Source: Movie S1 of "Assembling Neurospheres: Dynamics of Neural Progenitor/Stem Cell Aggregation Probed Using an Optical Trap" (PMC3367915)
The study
The authors grow neural progenitor/stem cells (NSCs) from adult rat hippocampus as neurospheres, dissociate them, and use optical tweezers to bring single cells close to other cells or neurospheres. They study the timing, distance and force of cell-cell interactions.

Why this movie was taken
It is one of the basic trapping trials on single cells; no drug treatment is stated for it. Cells are in PBS on an agarose-coated coverslip, imaged by transmitted light with no fluorescent marker, through the same 100x oil objective that focuses the 1064 nm trapping laser. Single panel. The white X marks the trap focus, on the trapped NSC; other cells are untrapped. Some NSCs carry filopodia, short or long. The X is at the same image position in the first and last frames, so the surroundings may shift instead; the paper does not say how the relative movement is made. Printed clock 0.00 to 52.80 s, 331 frames (about 0.16 s apart if evenly spaced). Scale bar 10 µm.

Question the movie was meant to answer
When a trapped NSC is brought near another NSC and then moved, how do the two cells behave relative to each other?

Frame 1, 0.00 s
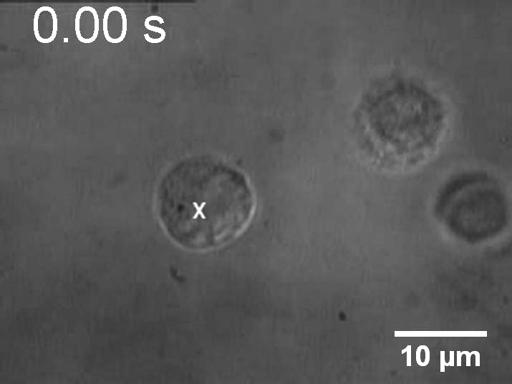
These are neural progenitor/stem cells from adult rat hippocampus, separated from the neurospheres in which they normally grow as clusters. Neurospheres can enlarge by division and also by cells meeting and sticking. In other work, neural progenitors adhere largely through cadherins such as N-cadherin (PMC6581678), and actin-filled filopodia can touch a neighbour before the cell bodies meet. Here the infrared trap holds one cell by its higher refractive index, so the experimenters can set its distance from another cell and then test, by moving it, whether the two have become mechanically linked. The agarose coating should limit adhesion to the glass, and over less than a minute growth or division can contribute nothing.

At the start the cells are separate. The trapped cell, about 10 µm across, is round with a mostly smooth edge, as expected for a suspended cell with little substrate tension. A barely visible straight line seems to stand off its margin, well to one side of the neighbours, and may be a thin filopodium. Its nearest neighbour lies roughly 12 µm away, edge to edge, and has a rough, fringed margin that probably reflects short protrusions or membrane ruffles, although focus could exaggerate it. A smaller, smoother cell sits close to that neighbour, with a narrow gap between them. No bridge to the trapped cell is resolved, though a thin tether could escape transmitted light.

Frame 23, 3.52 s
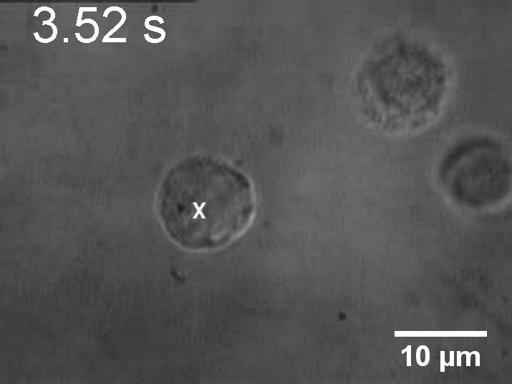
The trapped progenitor shows no sign of being mechanically coupled to its neighbours yet: they move past it freely while the trap holds it still. The two untrapped cells shift together by about 4 µm, nearly all in the first 2.5 s, then almost stop. They keep almost the same spacing, so the movement is probably the chamber or fluid carrying them passively, not crawling, which would be far too slow. Their shared motion is therefore not evidence that they adhere to each other.

The gap between the trapped cell and its rough-edged neighbour widens by roughly 2 µm, so this step does not bring them closer. The trapped cell stays round and its internal grain turns by no more than about 5°, so there is no visible pull and hardly any rotation. The faint straight line stays on the trapped cell while the surroundings slide past, which fits a thin filopodium of its own; it stands to one side and reaches neither neighbour. At about 2 µm/s, I estimate viscous drag on a 10 µm cell at only a few tenths of a piconewton, easily borne by a trap. No taut link is evident.

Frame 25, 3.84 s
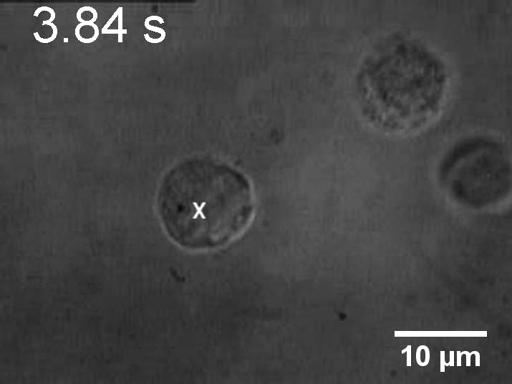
The progenitors are in a brief pause. Over these 0.32 s none of the three cells moves measurably, and the trapped cell stays about 14 µm, edge to edge, from its rough-edged neighbour, too far for their bodies to touch. The trapped cell keeps its round outline, and its internal grain does not turn, so it is neither rolling nor being deformed.

The stillness is a weak test for a hidden tether. A stretched, elastic filopodium should draw a freely suspended neighbour back once the imposed motion stops, and I estimate that a few tenths of a piconewton would shift it visibly even in this short time. No such recoil appears, which argues against a taut link. A slack one remains possible, as does a neighbour held by contact with the agarose. The whole field dims together, so the slightly altered cell texture probably reflects illumination or focus rather than a cellular response.

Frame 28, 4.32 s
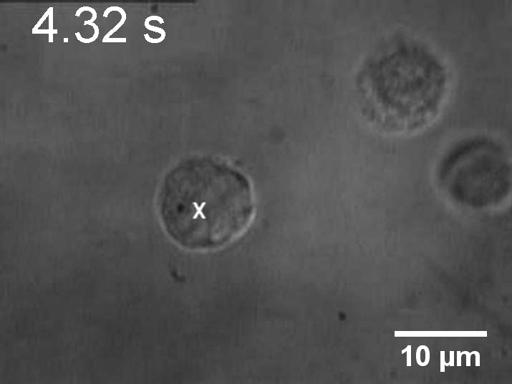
The progenitors stay separate and still, so the pause has now lasted about 0.8 s with no sign of a mechanical link. The rough-edged neighbour keeps its distance of about 14 µm from the trapped cell and is not drawn back, which modestly strengthens the case against a stretched filopodium between them. A slack one would still go undetected. I estimate that thermal motion would move a free cell of this size only about 0.2 µm in this time, so the stillness does not show that the neighbours are anchored to the agarose.

The trapped cell keeps its round outline and the orientation of its internal grain, so it is neither deforming nor rolling. The untrapped cells blur slightly while the trapped one stays fairly sharp. This could be a small focus change, with the trap carrying its cell along because both share the objective. The brightness recovers across the whole field, supporting the earlier reading that the dimming was not cellular.

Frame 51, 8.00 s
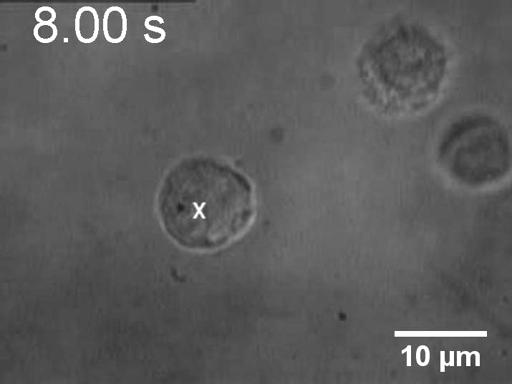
The trapped progenitor is pulled relatively further from its rough-edged neighbour, again without either cell showing a mechanical link. After staying still until about 5 s, both untrapped cells move about 2 µm together within roughly a second, then hold their new positions until 8 s. That speed, the sudden start and stop and the nearly constant spacing fit a second imposed step better than migration. The edge-to-edge gap grows only from about 14 to 15 µm, because most of the motion is sideways to the line joining the cells.

The roughly 2 s of stillness afterwards is a longer recoil test than the earlier pause. In other work, membrane tubes drawn from brain cells pull back with about 15 pN in cortical neurons and about 30 pN in astrocytes (PMC3701085), enough to draw a free neighbour back quickly. No return occurs, and the trapped cell keeps its round outline and the orientation of its grain. The faint line standing off its margin also stays with it, pointing well away from both neighbours, and is probably a filopodium that touches nothing. A taut tether is now less likely, although a slack one, or a neighbour held by the agarose, remains possible.

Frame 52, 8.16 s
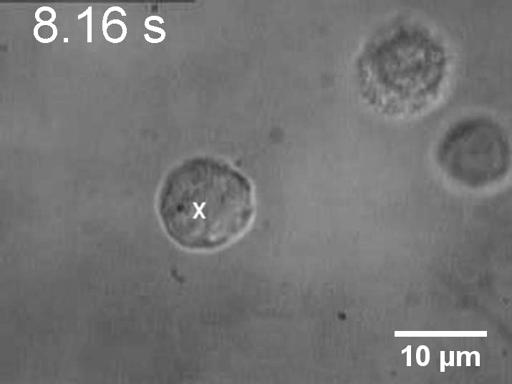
The progenitors hold their positions, still about 15 µm apart edge to edge. Neither untrapped cell moves measurably in these 0.16 s, so the second pause continues without recoil toward the trapped cell. This adds little to the 2 s of stillness already seen: a taut tether remains unlikely, and a slack one remains possible. The trapped cell also keeps its round outline and its place at the trap focus, so nothing is visibly pulling on it.

The whole field brightens at once, so the sharper grain in the rough-edged neighbour and the paler interior of the smaller cell are probably optical. Filopodia and ruffles usually remodel over seconds or longer, too slowly to alter both cells together in one frame interval. The neighbour's coarse margin does persist through the lighting change, which modestly favours real surface folds or short protrusions.

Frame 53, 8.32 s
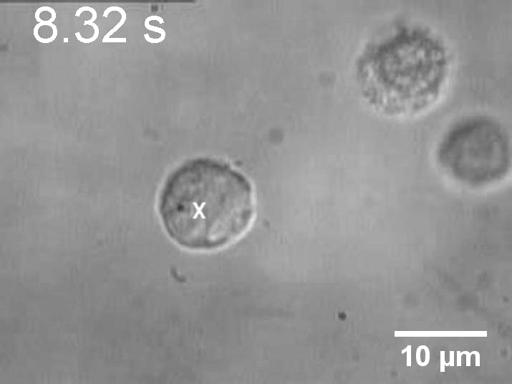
The progenitors remain separate and mechanically quiet. In these 0.16 s neither untrapped cell moves by more than the frame-to-frame flicker, and the rough-edged neighbour stays about 15 µm, edge to edge, from the trapped cell. The pause therefore continues without recoil, which fits the absence of a taut tether but adds almost nothing to the longer test already made. The trapped cell is still round and its grain keeps its orientation, so no visible force is stretching or turning it.

The field brightens again, and with the better contrast the neighbour's margin away from the trapped cell shows small dark tufts. These are probably short protrusions or surface folds that were already there, since actin-driven filopodia typically extend at around 0.1 µm/s, only hundredths of a micrometre in this interval. None is seen reaching across the gap, so adhesion between the two cells has not yet really been tested.

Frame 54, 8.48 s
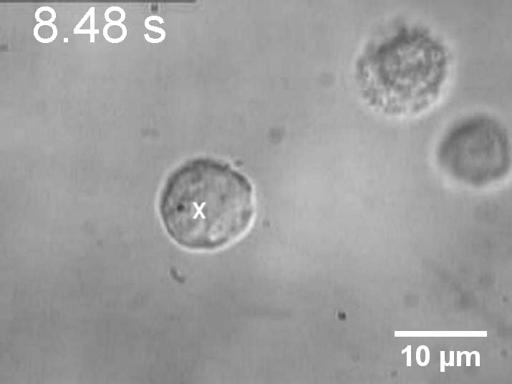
The progenitors stay apart and mechanically quiet for another 0.16 s. The rough-edged neighbour remains about 15 µm, edge to edge, from the trapped cell, and the smaller cell keeps its place beside it, so the pause continues with no recoil. The trapped cell is still round and its grain keeps its orientation, so it is neither turning nor being stretched. Its internal grains look slightly crisper, but the brightness changes across the field too, so this is probably optical rather than organelle movement.

The very faint line on the trapped cell's margin has kept the same bearing since the start. If it is a filopodium, as seems likely, it points well away from both neighbours and is far too short to reach either, so it gives no evidence of a link.

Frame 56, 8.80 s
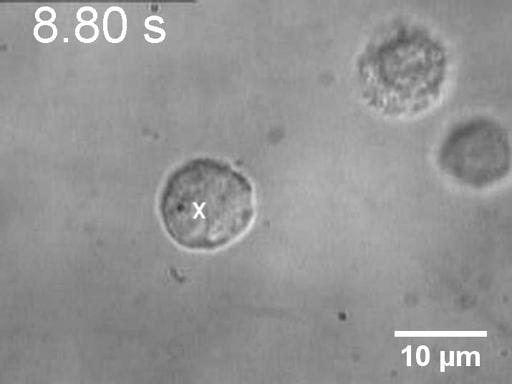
The progenitors stay separate and mechanically quiet, with the rough-edged neighbour still about 15 µm from the trapped cell, edge to edge. Both untrapped cells shift by at most about 0.2 µm, close to the measurement limit and to what I estimate thermal motion could produce. Neither moves clearly toward the trapped cell, so there is still no recoil to suggest a stretched tether. The trapped cell stays round with its grain in the same orientation, and no process crosses the gap. Its fainter internal grain and the smaller cell's softer edge probably reflect focus or image quality rather than cytoplasmic change.

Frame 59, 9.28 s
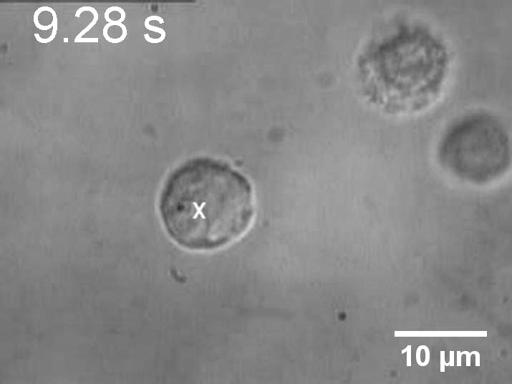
The untrapped progenitors stir slightly, and the trapped cell still shows no sign of being linked to them. From about 8.96 s both drift the same way, the rough-edged neighbour by roughly 0.2 µm and the smaller cell by 0.3 to 0.5 µm by 9.28 s. The neighbour's shift is within what I expect from thermal motion. The shared direction hints at a small imposed nudge, but it is too little to establish one.

The gap between the trapped cell and its rough-edged neighbour stays about 15 to 16 µm. The trapped cell stays round with its grain in the same orientation, so no pull or rotation shows, and the probable filopodium on its margin still points well away from both neighbours.

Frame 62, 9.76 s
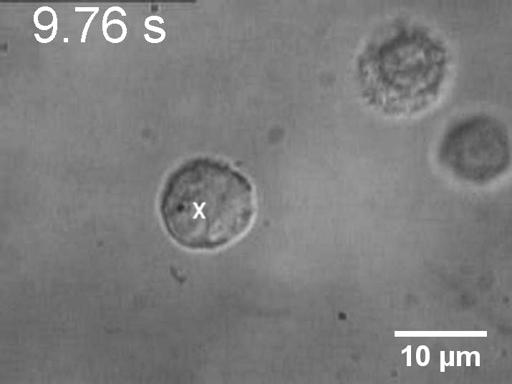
The progenitors are almost at rest and still show no mechanical link. Over these 0.48 s the rough-edged neighbour slips back by about 0.2 µm to where it had been a second earlier, while the smaller cell keeps its small displacement. The two cells therefore no longer move together, and shifts this small can be thermal jitter. The neighbour stays 15 to 16 µm, edge to edge, from the trapped cell. Its slight return runs mostly sideways to the line joining them, so it is not a convincing recoil; a slack tether or a neighbour held by the agarose cannot be ruled out.

The trapped cell remains round, with its grain unturned, so it is neither stretched nor rotated. A ring-like contour inside the neighbour looks somewhat clearer, and might be the nuclear outline or surface folds seen at a slightly different focus; the whole field has dimmed, so I would not read it as cellular remodelling. At this separation, adhesion remains untested.

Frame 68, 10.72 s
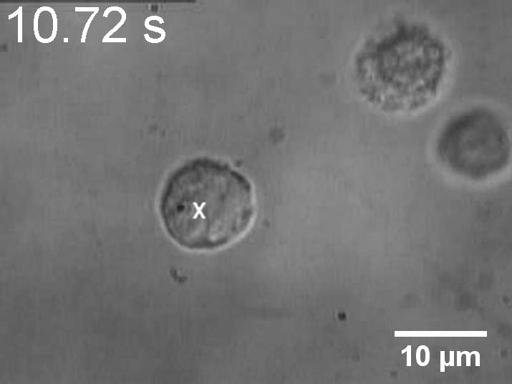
The untrapped progenitors are carried through a small step, and the trapped cell still shows no mechanical link to them. Both stay put until about 9.92 s, move together by roughly 0.3 to 0.4 µm by 10.24 s, then largely hold position. The shared direction and the pace of a little over 1 µm/s fit imposed motion better than crawling or independent thermal drift.

Most of the motion runs sideways to the line joining the trapped cell and its rough-edged neighbour, so their edges remain about 15 to 16 µm apart. The pair may drift by a further 0.1 to 0.2 µm toward the end, too little to count as recoil. The trapped cell keeps its round outline and the orientation of its grain, so it is neither visibly pulled nor turned. The neighbour's surface grain looks sharper, probably from focus rather than ruffle remodelling. These small steps test for an existing tether, but not for adhesion on contact.

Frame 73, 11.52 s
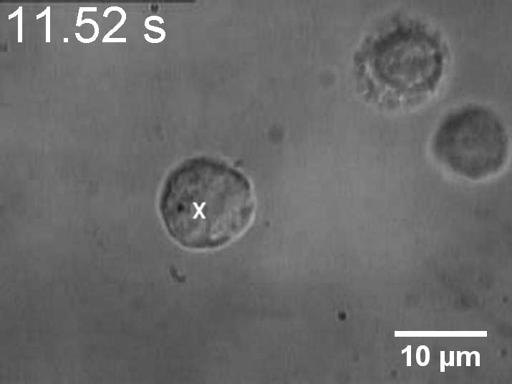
The untrapped progenitors stay almost in place laterally but appear to shift in height relative to the focal plane, with still no sign of a link to the trapped cell. From about 11.2 s the rough-edged neighbour's fine surface grain gives way to a dark ring surrounded by a tufted fringe, and the smaller cell's edge and interior also change. The trapped cell's outline and grain barely alter, so this is probably an axial move of the chamber or objective, with the trap holding its cell near focus, rather than two cells remodelling together.

The fringe now looks like short protrusions or folds around a compact body, though the ring could also be the edge of a large nucleus. After 11.2 s the two cells also slip the same way by 0.4 to 0.5 µm, which fits a slight sideways component of that imposed move better than independent thermal motion, and is not a recoil. If the cells sit at different heights, the 15 to 16 µm gap underestimates their true separation.

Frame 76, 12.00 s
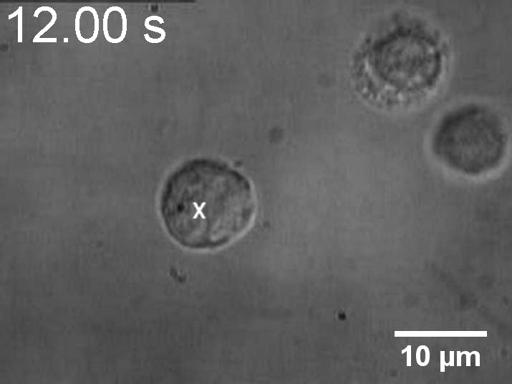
The progenitors remain unlinked, and little changes in this half second. The smaller untrapped cell shifts by about 0.3 µm and its rough-edged neighbour by about 0.2 µm, in much the same direction and not clearly toward the trapped cell. These shifts are close to the measurement limit and to thermal motion, so they indicate neither recoil nor migration. The trapped cell's outline and grain are almost unchanged, so no pull or rotation is visible, and the edge-to-edge gap stays about 15 to 16 µm.

The neighbour's dark ring and tufted fringe persist, while the halos around both untrapped cells look slightly broader. This fits a sustained or still slightly changing height difference from the focal plane, as suggested earlier. That the fringe remains recognisable from frame to frame favours real surface folds or short protrusions, but they reach only a micrometre or two from the compact body, far short of the trapped cell. Adhesion on contact is still untested.

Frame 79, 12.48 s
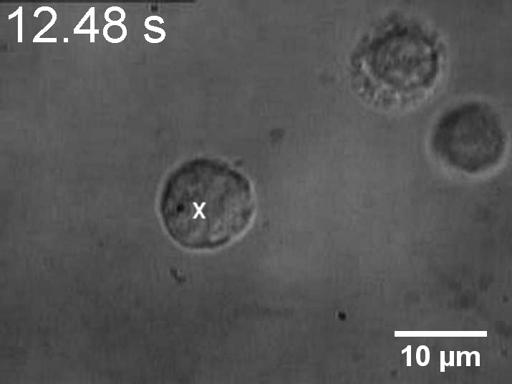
The progenitors remain separate, and the rough-edged neighbour creeps very slightly, partly toward the trapped cell. It moves about 0.1 µm by 12.32 s and a further 0.2 µm in the final frame interval, with its core and tufted fringe moving together. The smaller cell moves less, about 0.1 µm.

Such small shifts are close to thermal motion and the measurement limit, and the neighbour had already been creeping the same way for about a second, so this may be slow drift of the chamber rather than a new event. A tether pull is less likely, because the trapped cell keeps its round outline, position and orientation.

The edge-to-edge gap is still about 15 µm and no process is seen crossing it. The faint line on the trapped cell, probably a filopodium about 5 µm long, still points well to one side of both neighbours. Adhesion on contact remains untested.

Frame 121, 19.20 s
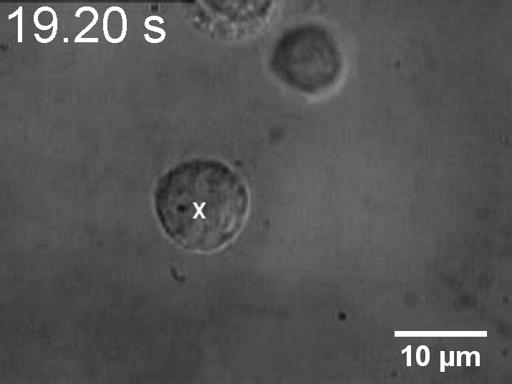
The untrapped progenitors are carried through much larger imposed steps, and drag displaces and turns the trapped cell. Both untrapped cells creep slightly until about 13.6 s, sweep some 10 µm sideways by about 15 s at up to about 15 µm/s, rest, then move about 5 µm away and about 7 µm sideways again. Their spacing changes little, as expected for passive transport.

During the fast sweep the trapped cell shifts about 1 µm the same way, then largely returns. This points away from its neighbours' starting side, so it probably reflects fluid drag, which I estimate at around 1 to 2 pN, against the trap's restoring force, rather than a tether. Its internal grain also turns by about 20° with each sideways sweep.

The turning swings its filopodium into clearer view: a thin line, about 6 to 8 µm long, now stands on the downstream side and moves round with the cell, as a process rooted in its surface should. The smaller cell is now nearest, about 11 µm edge to edge. The filopodium points away from it and no contact or bridge is visible.

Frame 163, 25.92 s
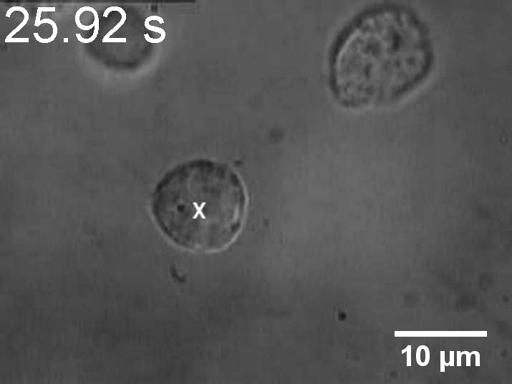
The experimenters carry the rough-edged cell out of view and bring a new progenitor toward the trapped one, with no sign that any of these cells are linked. By 21.44 s the surroundings sweep about 20 µm sideways, averaging roughly 9 µm/s and peaking near 17 µm/s. A larger, oval, granular cell enters, keeping nearly constant spacing from the smaller cell, as passive transport predicts.

The trapped cell shifts about 0.7 µm downstream, then largely returns, fitting 1 to 2 pN of drag against the trap's restoring force. It also turns by about 20°, and its filopodium turns with it, now a straight line about 7 to 8 µm long on the downstream side.

The smaller cell passes within about 8 µm of the trapped cell at about 20.5 s, close to the filopodium's length, but lies in a different direction from it and travels on without being held. The newcomer is carried about 5 µm away by 23.68 s, then mostly back, ending about 15 µm away, edge to edge. Its crisp granules suggest it lies nearer the trapped cell's height than the blurred smaller cell. The filopodium reaches no neighbour, so adhesion remains untested.

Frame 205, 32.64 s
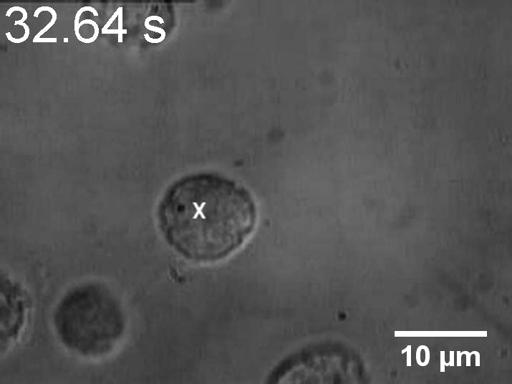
The trapped progenitor becomes linked to the smaller cell, most likely by its filopodium, while the oval newcomer passes close and leaves freely. A fast sweep around 28.16 s, about 17 µm in half a second, drags the trapped cell about 4 µm downstream; it nearly escapes before the trap recovers most of that. Both untrapped cells travel about equally in this sweep, so the smaller cell is not yet held. It stops about 6 to 7 µm from the trapped cell, edge to edge, within the filopodium's length and close to where it pointed. From about 28.6 s a faint line spans this gap.

The restraint follows. In a step near 30 s the smaller cell travels 5.3 µm against the newcomer's 6.6 µm, and in the last second about 7 µm against roughly 11 µm. The line is then straight across an 8 µm gap, and the trapped cell's grain has turned about 40° since 29 s, in step with its partner's bearing. Capture of an existing filopodium would explain this without new growth, although the contact itself is not resolved.

The newcomer lingers about 2 to 3 µm away on the opposite side from about 28.6 s, and by 32.64 s is about 12 µm off with no bridge. The bodies never visibly touched, so adhesion on contact remains untested. A rough-edged cell now in view is probably the original neighbour.

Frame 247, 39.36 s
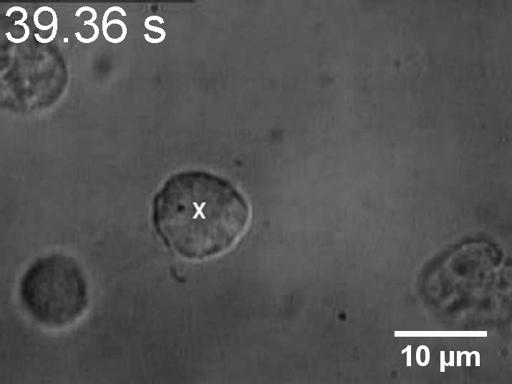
The trapped progenitor holds the smaller cell on a thin tether, probably its filopodium, while the chamber moves past. The surroundings move about 7 µm one way by 34.88 s, rest until about 36 s, then move roughly 11 µm in another direction. The cell with coarse granules on the far side follows this transport, but the smaller cell travels only about 3 and 8 µm, lagging both times toward the trapped cell.

The smaller cell thus swings around the trapped cell, with their centres about 17 to 18 µm apart. A faint, straight line crosses the 8 to 9 µm gap throughout and turns with the pair. The trapped cell's internal grain turns too, first one way and then back by almost the same angle as the line, so the tether appears firmly rooted on the trapped cell rather than sliding round it. Floating higher could reduce the smaller cell's travel, but would not explain the arc, the line or the turning.

The centre spacing widens by about 1 µm as the second movement begins, which may be slack being taken up, a strand tilting into the focal plane or slight stretch. I estimate that a few tenths of a piconewton could restrain the smaller cell while barely shifting the trapped one. Without body contact, the link suggests that fine processes can couple progenitors at a distance.

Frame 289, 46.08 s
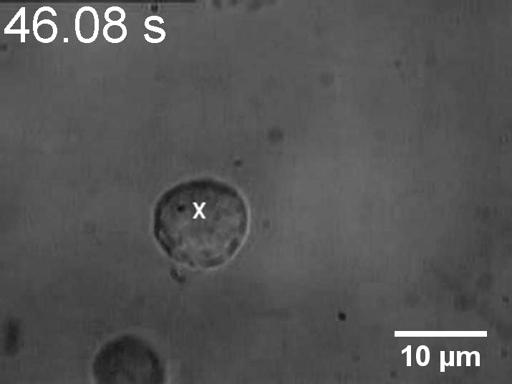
The trapped progenitor and the smaller cell continue to behave as a tethered pair. A lobed cell that had entered on the far side is carried about 9 µm in two steps by 42.72 s, but the smaller cell moves only about 4.5 µm by 43.84 s, mostly sideways to that transport, along an arc around the trapped cell. After a rest, a fast sweep in another direction removes the other cells from view, and the smaller cell swings roughly 16 µm back round. Their centres stay about 18 µm apart throughout, which neither floating higher nor passive transport explains.

The faint line crosses the 9 µm gap through the whole interval, apart from moments blurred by the fast sweep, and always points to the smaller cell. Its nearly constant length suggests a taut link that hardly stretches under what I estimate is about 1 pN of drag on the smaller cell. In other work, drawing out a membrane tube takes about 15 pN from cortical neurons (PMC3701085), so an existing filopodium fits better than a freshly pulled tube.

The trapped cell shifts 1 to 2 µm downstream and its grain turns by about 50°, close to its partner's change of bearing. The partner probably turns it through the tether, though flow may help, since drag also turned the cell before any link.

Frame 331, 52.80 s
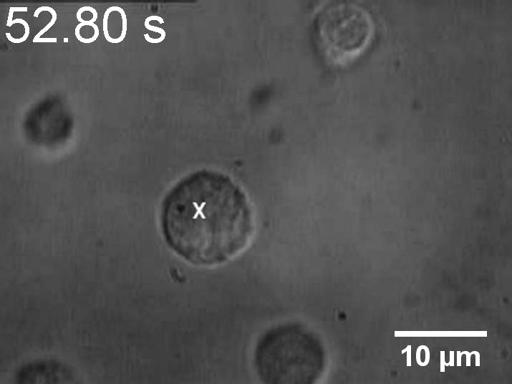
The tether between the trapped progenitor and the smaller cell holds through several changes of direction. The smaller cell swings through roughly 95° around the trapped cell by 51.68 s, mostly after 48.32 s, then back about 35° as transport changes. Their centres stay about 17 to 18 µm apart.

The clearest restraint comes between 50.56 and 51.68 s: another untrapped cell, newly in view on the opposite side, travels about 3.5 µm, mostly outward along the tether direction, while the smaller cell moves only 1 to 2 µm sideways, without receding. Passive carriage or floating higher cannot readily explain this.

The trapped cell shifts 2 to 3 µm downstream during each of the two fast sweeps, near 49 s and 52 s, then largely recovers. In the last sweep its grain turns back by about 36°, the same angle as its partner's swing, so the pair turns almost as one body with the tether rooted at a fixed point. It is briefly angular roughly toward its partner, perhaps membrane drawn out at the attachment, though rotation could look similar. The thin line is visible until about 48.6 s, fades during the sweeps, and shows faintly again across the gap from about 50.7 s and at the end. The cells thus finish mechanically coupled across a 9 µm gap, without body contact or visible shortening of the link.

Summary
The trapped progenitor serves as a fixed point past which the surroundings are carried, so a neighbour's failure to travel with them reveals a mechanical link. Until about 13 s the rough-edged and smaller cells move together in short steps, keeping their spacing, with no recoil toward the trapped cell. The trapped cell carries a thin filopodium, barely visible at first and then clear from about 15 s as a line 6 to 8 µm long. Larger sweeps (13.6–25.9 s) shift the trapped cell about 1 µm downstream and turn it by about 60° in all, swinging the filopodium round with it. A very fast sweep near 28.2 s brings an oval cell to 2–3 µm on one side and the smaller cell to 6–7 µm on the other, where the filopodium pointed. From 28.6 s a faint line spans the gap to the smaller cell. That cell lags other cells slightly near 30 s and strongly from about 32 s, while the oval cell leaves freely. The smaller cell then circles the trapped cell, centres 17–18 µm apart, through several changes of direction until 52.8 s. The trapped cell turns in step with it. The link therefore most likely formed at 28–30 s by capture of the existing filopodium; the touching itself was not resolved.

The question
Largely answered for a filopodial link. Two behaviours appear. Unlinked progenitors pass freely, as the rough-edged cell does between 0 and 19.2 s and the oval cell does even after coming within 2–3 µm. The smaller cell instead becomes restrained at a distance, circling the trapped cell across an 8–9 µm gap on a visible thin strand, without body contact. The best evidence is 32–39 s, the swing at 44–46 s, and 50.6–51.7 s, when another cell moves outward but the smaller cell does not recede. The final frame shows the pair still separated and linked. The link's molecular nature and strength remain unresolved, and adhesion by body contact was not tested.

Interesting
First, the smaller cell became linked across 6–7 µm, whereas the oval cell did not at 2–3 µm on the opposite side. Coupling may depend on where a long filopodium happens to point more than on how close the bodies come. The smaller cell had also passed within about 8 µm at 20.5 s, away from the filopodium's direction, without being held. Confidence is low to moderate, with one link seen. Presenting neighbours deliberately to the filopodium and to bare membrane, with and without calcium, would test this and any cadherin role.

Second, the centre spacing rises from about 15 µm at first contact to 17 and then 18 µm, after which the link neither visibly stretches nor shortens. The early rise may be slack or tilt being taken up. Drag here is probably only 1 to a few piconewtons, whereas drawing a membrane tube takes about 15 pN from cortical neurons (PMC3701085), so an existing actin-based filopodium is more likely than a drawn tube. Confidence is moderate for the near-constant length, lower for the cause. Calibrated pulling, with and without an actin inhibitor, could separate these.

Third, the trapped cell turns in the trap by nearly the same angle as its partner swings, for example about 36° back in the last sweep. This explains why the strand does not wrap around the cell and shorten, and suggests that its root does not slide freely in the membrane. Confidence is moderate, because flow alone also turned the cell before it was linked. Cutting the strand with a laser and repeating the same sweep would show how much of the turning comes through the tether.

